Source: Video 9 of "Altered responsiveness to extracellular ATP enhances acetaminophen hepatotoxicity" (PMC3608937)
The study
The authors use mice, human HepG2 cells and primary mouse hepatocytes to ask whether ATP outside the cell, acting on P2 purinergic receptors, plays a part in liver cell injury from acetaminophen (APAP) overdose, and what intracellular calcium does in such cells.

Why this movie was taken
It is the receptor-blocker condition in a set of primary mouse hepatocyte recordings that also includes control and APAP-only cells. Cells on glass coverslips were incubated with APAP (20 mM) and suramin (0.1 mM, a non-selective P2 receptor antagonist) for 6 hours, then loaded with the calcium dye Fluo-4-AM (4 µM). ATP (10 µM) is used as the stimulus. Time-lapse confocal microscopy, single panel; fluorescence is shown in a rainbow palette (blue background; dark blue presumably low, green and warmer colours higher). No clock, scale bar or label is visible in the frames seen; the frame interval and the moment of ATP addition are not stated. The movie was identified from file number and caption only.

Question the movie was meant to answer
How does the calcium signal in individual APAP- and suramin-treated hepatocytes behave over the recording, when ATP is used as the stimulus?

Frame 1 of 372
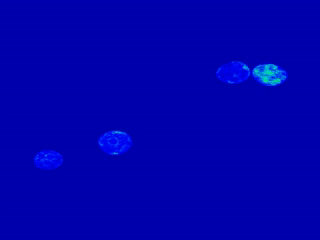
These are primary mouse hepatocytes, isolated and plated on glass, where resting cytosolic calcium is normally held near 100 nM by pumps that return it to the endoplasmic reticulum (ER) or export it. In healthy hepatocytes, ATP outside the cell activates P2Y receptors; Gq and phospholipase C then make IP3, which opens ER calcium channels, often producing repeated spikes, while P2X channels can admit calcium directly. Here the cells have spent six hours with APAP, whose reactive metabolite NAPQI depletes glutathione and damages mitochondria, and with suramin, which blocks many P2 receptors. The recording asks whether such cells keep steady calcium and what they do when ATP is used as the stimulus.

At the start, three of the four cells hold a low Fluo-4 signal, consistent with resting calcium, and all four keep rounded, intact outlines. One member of the touching pair is clearly brighter than its neighbour, so the cells do not start alike: it may have raised calcium from injury, or simply more dye, since Fluo-4 intensity is not ratiometric. One isolated cell shows a ring around a dim centre, probably the nuclear envelope and perinuclear ER, with brighter patches at its edge; some dye may sit in organelles. Nothing here shows whether ATP is already present.

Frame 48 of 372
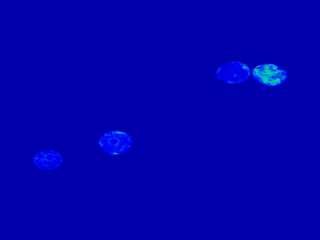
The hepatocytes hold their calcium steady over this stretch: Fluo-4 stays low in the same three cells, with no spike, wave or lasting climb in the frames sampled, although a brief spike between them could be missed. In the dim cells, leak into the cytosol is probably still balanced by the ER and plasma-membrane calcium pumps, so six hours of APAP has not left them in visible calcium overload. All four also keep their outlines and their dye, which argues against membrane rupture.

The bright member of the touching pair stays bright without fading or pulsing. That makes a passing spike caught at the start unlikely and leaves a sustained calcium rise or heavier dye loading. Its neighbour remains dim, so no calcium signal is seen spreading between them.

The quiet could be a baseline before ATP, or suramin blocking P2 receptors after it; these frames cannot separate the two.

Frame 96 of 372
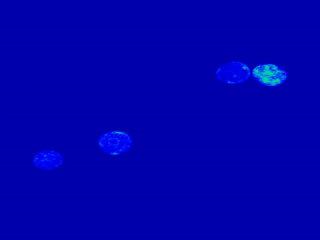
The hepatocytes still hold their calcium level: no cell shows a spike, wave or sustained climb in the frames sampled, and the bright member of the touching pair stays high while its neighbour stays low. A quarter of the way through the recording, calcium entry and removal therefore still appear balanced in the three dim cells.

In the larger isolated cell, the perinuclear ring and the bright patches at the edge keep their places while the fine mesh between them shifts slightly. Local calcium release would be expected to come and go, so the lasting patches more likely mark dye held in organelles or an uneven layer of cytoplasm. The shifting mesh may be organelles moving or focus and noise, and it does not add up to a calcium response. Whether ATP has been added remains unknown, so this quiet cannot yet be credited to suramin.

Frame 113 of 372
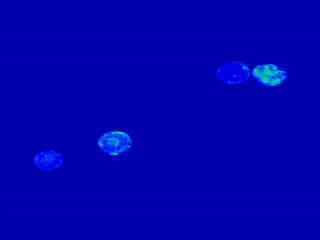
Both isolated hepatocytes have begun a calcium rise, the first clear change in this recording. The smaller cell lifts from about frame 98 to 101 and the larger from about 103, with new pictures arriving only every two or three frames, so they start almost together. By 113 the larger cell is plainly brighter across cytoplasm and nucleus, with no travelling front resolved. In both, the formerly dim centre fills in, which supports its being the nucleus: calcium in the cytosol passes through nuclear pores, and Fluo-4 there reports it. A focus shift is unlikely, because the outlines hold while the nuclei fill.

The dim member of the touching pair does not respond yet, and its bright partner rises by only a few per cent, little more than its earlier drift. Two separate cells starting together suggests a shared stimulus. In the same authors' control and APAP-only recordings most cells begin rising between roughly frames 90 and 130, so ATP has probably just arrived here too, though no label marks it. Receptors that suramin blocks incompletely could then drive IP3-mediated ER release or calcium entry; rat P2X4, for example, is largely suramin-insensitive (PMC4340402). Independent failure of calcium control in injured cells would be a less simple explanation.

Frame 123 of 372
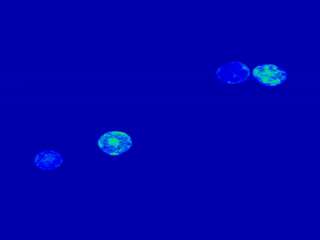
Calcium keeps climbing in the larger isolated hepatocyte: release or entry is still outpacing the pumps. Fluo-4 rises step by step from frame 113 to 123 without a dip, so this is a build-up so far rather than a completed spike. It is slower than in most cells of the authors' control and APAP-only recordings, which jump within a few pictures, as might be expected if suramin leaves only part of the receptor drive.

The nucleus shows the rise most strongly, going from a pale disc to one of the brightest parts of the cell, while the cytoplasm rises less and stays mottled. This need not mean a separate nuclear calcium source: the nucleus lacks the organelles that exclude dye from much of the cytoplasm, and in heart cells Fluo-4 binds calcium more tightly in the nucleus (PMC6373492). The intact outline and retained dye argue against gross membrane rupture.

The smaller isolated cell also keeps brightening, chiefly in its nucleus. The dim member of the touching pair starts to lift near frame 119, later than the isolated cells, and its bright partner edges upward. The cells therefore respond at staggered times and strengths, which could reflect unequal receptor block or uneven APAP injury.

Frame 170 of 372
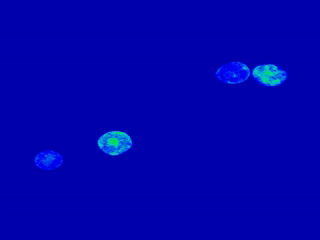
The larger isolated hepatocyte's calcium rise slows and settles onto a raised plateau. Its nucleus brightens further until about frame 147, then barely changes to frame 170, while the cytoplasm gains only a little. Release or entry is probably now matched by the pumps at a higher level. No fall follows, so this is neither a completed spike nor the repeated spiking that ATP often evokes in healthy hepatocytes. In other cells, such plateaus often depend on calcium entry, including store-operated entry, but impaired pumping after APAP would also fit.

The other three cells rise as well, by less. The dim member of the touching pair climbs throughout this stretch: its perinuclear ring and edge become clearer, and its nucleus gradually fills, approaching twice its starting display level by 170. A slight focus change may sharpen the ring, but it would not readily fill the nucleus while the outline holds. The smaller isolated cell keeps a modestly raised signal, strongest in its nucleus. The bright partner gains several per cent by about frame 145 and then levels off. All four cells have therefore responded, at different times and strengths.

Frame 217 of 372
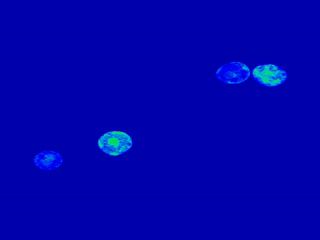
The larger isolated hepatocyte holds its raised calcium plateau: its nucleus stays strongly lit from frame 170 to 217, and the cytoplasm gains at most a trace, with no decline or spike. Calcium supply and removal therefore seem balanced at this higher level, and the cell has not restored its earlier resting state. Its smooth outline and retained Fluo-4 still argue against membrane rupture.

The dim member of the touching pair completes its slower rise. Its nucleus, already partly filled at frame 170, brightens until about 200 to 220, while its cytoplasm and edge peak near 195 and then begin to slip back. A cytosolic rise reaching the nucleus through pores, with the nucleus lagging on the way down, would look like this. Its bright partner stays at the slightly raised level it reached earlier. That partner's own rise was small and earlier, so calcium or IP3 passing between the pair through gap junctions is possible but not shown.

The smaller isolated cell keeps its raised nuclear signal and adds a little more. Delayed, unequal rises could reflect partly blocked ATP responses or cell-by-cell APAP injury.

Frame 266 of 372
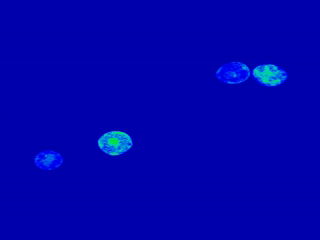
The larger isolated hepatocyte stays on its raised calcium plateau. Its nucleus and cytoplasm brighten by no more than a trace between frames 217 and 266, with no spike or return toward rest. The pumps are not clearing the load, yet supply is not running away either. A rise this long-lived probably needs continuing entry across the plasma membrane or weakened removal, because a single release from the ER would normally be pumped away; without a frame interval, its real duration is unknown. The retained dye still argues against rupture. The small dark spot at one edge of this cell, distinct since the surrounding cytoplasm brightened, could be a vacuole or lipid droplet, and its slight bulge is too small to call a bleb.

The touching pair now starts to recover. The dim member has passed its peak and fades slowly in cytoplasm and nucleus, and its bright partner slips back by a few per cent, as pumps removing calcium would produce; bleaching or dye loss may contribute. The smaller isolated cell keeps its raised nuclear signal. The cells therefore now differ in direction as well as size: one pair declines while the isolated cells hold.

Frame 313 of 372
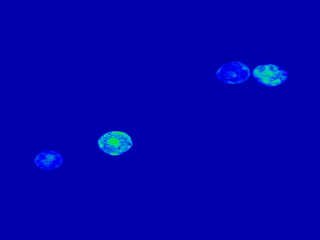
The larger isolated hepatocyte keeps its raised calcium plateau between frames 266 and 313, with its nucleus and cytoplasm holding nearly the same Fluo-4 level apart from small flicker in the mesh. Calcium supply and removal therefore still appear matched, and the cell is neither recovering nor sliding into runaway overload. The signal sits below the top of the display range, so the plateau is not simply clipped by the palette, although without calibration its absolute calcium level is unknown. The smaller isolated cell likewise keeps its nuclear signal, which even gains a little.

The touching pair continues its slow recovery: the dim member fades further in cytoplasm and nucleus, and its bright partner loses several per cent more. Bleaching could add to this, but bleaching alone would be expected to dim the isolated cells too, so the pair is probably clearing calcium that the larger cell is not. The small dark spot at that cell's edge stays in place, which fits a vacuole or lipid droplet better than a growing bleb.

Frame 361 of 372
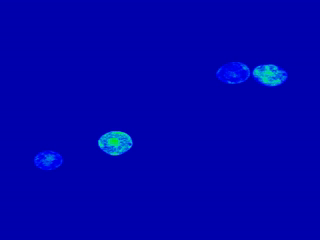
The larger isolated hepatocyte reaches frame 361 still on its calcium plateau. Its nucleus and cytoplasm keep the same Fluo-4 level, with only flicker in the mesh, so supply and removal still appear matched, and it has not returned to its starting level since the rise began near frame 103. The steady outline and retained dye give no sign of rupture.

The dim member of the touching pair keeps fading. Its cytoplasm has lost most of its rise, while its nucleus stays well above its starting level, as would be expected if the nucleus empties more slowly through its pores. The bright partner is back close to its level before the response. The smaller isolated cell dims a little in its cytoplasm but keeps a clearly raised nuclear signal.

Because differences in brightness between cells may reflect dye loading, only changes within a cell are informative. By that measure all four responded: one strongly and without recovery, one weakly and mainly in the nucleus, one weakly and late with partial recovery, and one by several per cent with near-complete recovery. Partial P2 block by suramin or uneven APAP injury could produce this spread.

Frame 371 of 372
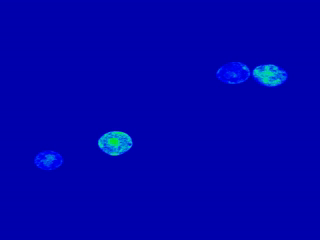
The hepatocytes do not visibly change over these last frames, so the recording ends with the larger isolated cell still on its calcium plateau. Fluo-4 in its nucleus and cytoplasm varies only by flicker, and the cell never returns to its starting level. Continued entry or weakened pumping probably sustains the rise. A flat signal fits matched supply and removal, but Fluo-4 nearing saturation could also hide a further climb, even though the display is not clipped.

The dim member of the touching pair ends with a nuclear signal below its peak but still above its start, its bright partner ends near its level before the response, and the smaller isolated cell keeps its raised nucleus. All four end with intact outlines and retained dye, so no cell shows signs of rupture. The response is therefore one large sustained rise and three smaller ones, two of them recovering at least partly, with no repeated spiking. That is compatible with suramin limiting ATP responses, but cannot establish it.

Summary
Hepatocytes keep resting cytosolic calcium low by pumping it into the ER or out of the cell. Extracellular ATP can raise it through P2Y receptors and IP3-driven ER release, or through P2X entry. These four cells had six hours of APAP, which can impair calcium control, with suramin, which blocks many P2 receptors.

No cell shows a clear calcium change from frame 1 to about 96. The two isolated cells then rise almost together, the smaller from about frame 98 to 101 and the larger from about 103. The larger climbs strongly in cytoplasm and nucleus, levels off near 147 and stays raised through 371, probably through continued entry or weakened removal. The smaller gains mainly a brighter nucleus, which it keeps. The bright partner in the touching pair gains several per cent by about 145 and drifts back close to its starting level. The dim partner rises from about 119, peaks near 195 in its cytoplasm and 200 to 225 in its nucleus, and then recovers partly. All outlines remain intact.

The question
All four cells respond, unequally: one large sustained rise (frames 1, 123, 371), two weaker rises seen best in the nucleus (smaller cell, 1 and 266; dim partner, 113 and 217), and one small transient one. Outlines hold while nuclei fill, so focus alone is unlikely. No cell makes repeated spikes in any frame.

ATP addition is unmarked, but in the authors' control and APAP-only recordings most cells also begin rising between about frames 90 and 130, so ATP probably triggered these rises. Those cells mostly rise faster. Three of the four cells here rise less than most APAP-only cells, while the larger rises about as much. This fits partial P2 block by suramin, but four cells with uncalibrated, palette-coded dye cannot establish it; uneven APAP injury or dye loading could contribute.

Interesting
The larger isolated cell's nucleus changes from dim to brighter than most of its cytoplasm (frames 1, 113, 170), and the two other dim cells' nuclei fill too. Calcium entering through nuclear pores probably explains the rise; tighter calcium binding by Fluo-4 in the nucleus, known from heart cells (PMC6373492), could explain its greater brightness. I am confident of the change, not of a nuclear calcium source. Ratiometric sensors targeted to nucleus and cytosol would test this.

The larger cell never returns toward its starting level, whereas the touching pair recovers and the control cells fall most of the way back. Store-operated entry, oxidant-activated TRPM2 channels implicated in acetaminophen injury (PMC8389341) or failing pumps could sustain it, as could dye saturation hiding further change; my confidence in any one is low. Removing external calcium or blocking Orai or TRPM2 at the plateau, with ionomycin calibration, would help separate them.

The touching pair does not respond in step: the bright partner has nearly levelled off while the dim one is still climbing. Different receptor drive, or slow passage of IP3 or calcium through gap junctions, could explain the lag. I am confident of the lag, not of its cause. Blocking gap junctions or removing ATP with apyrase during the lag would test it.

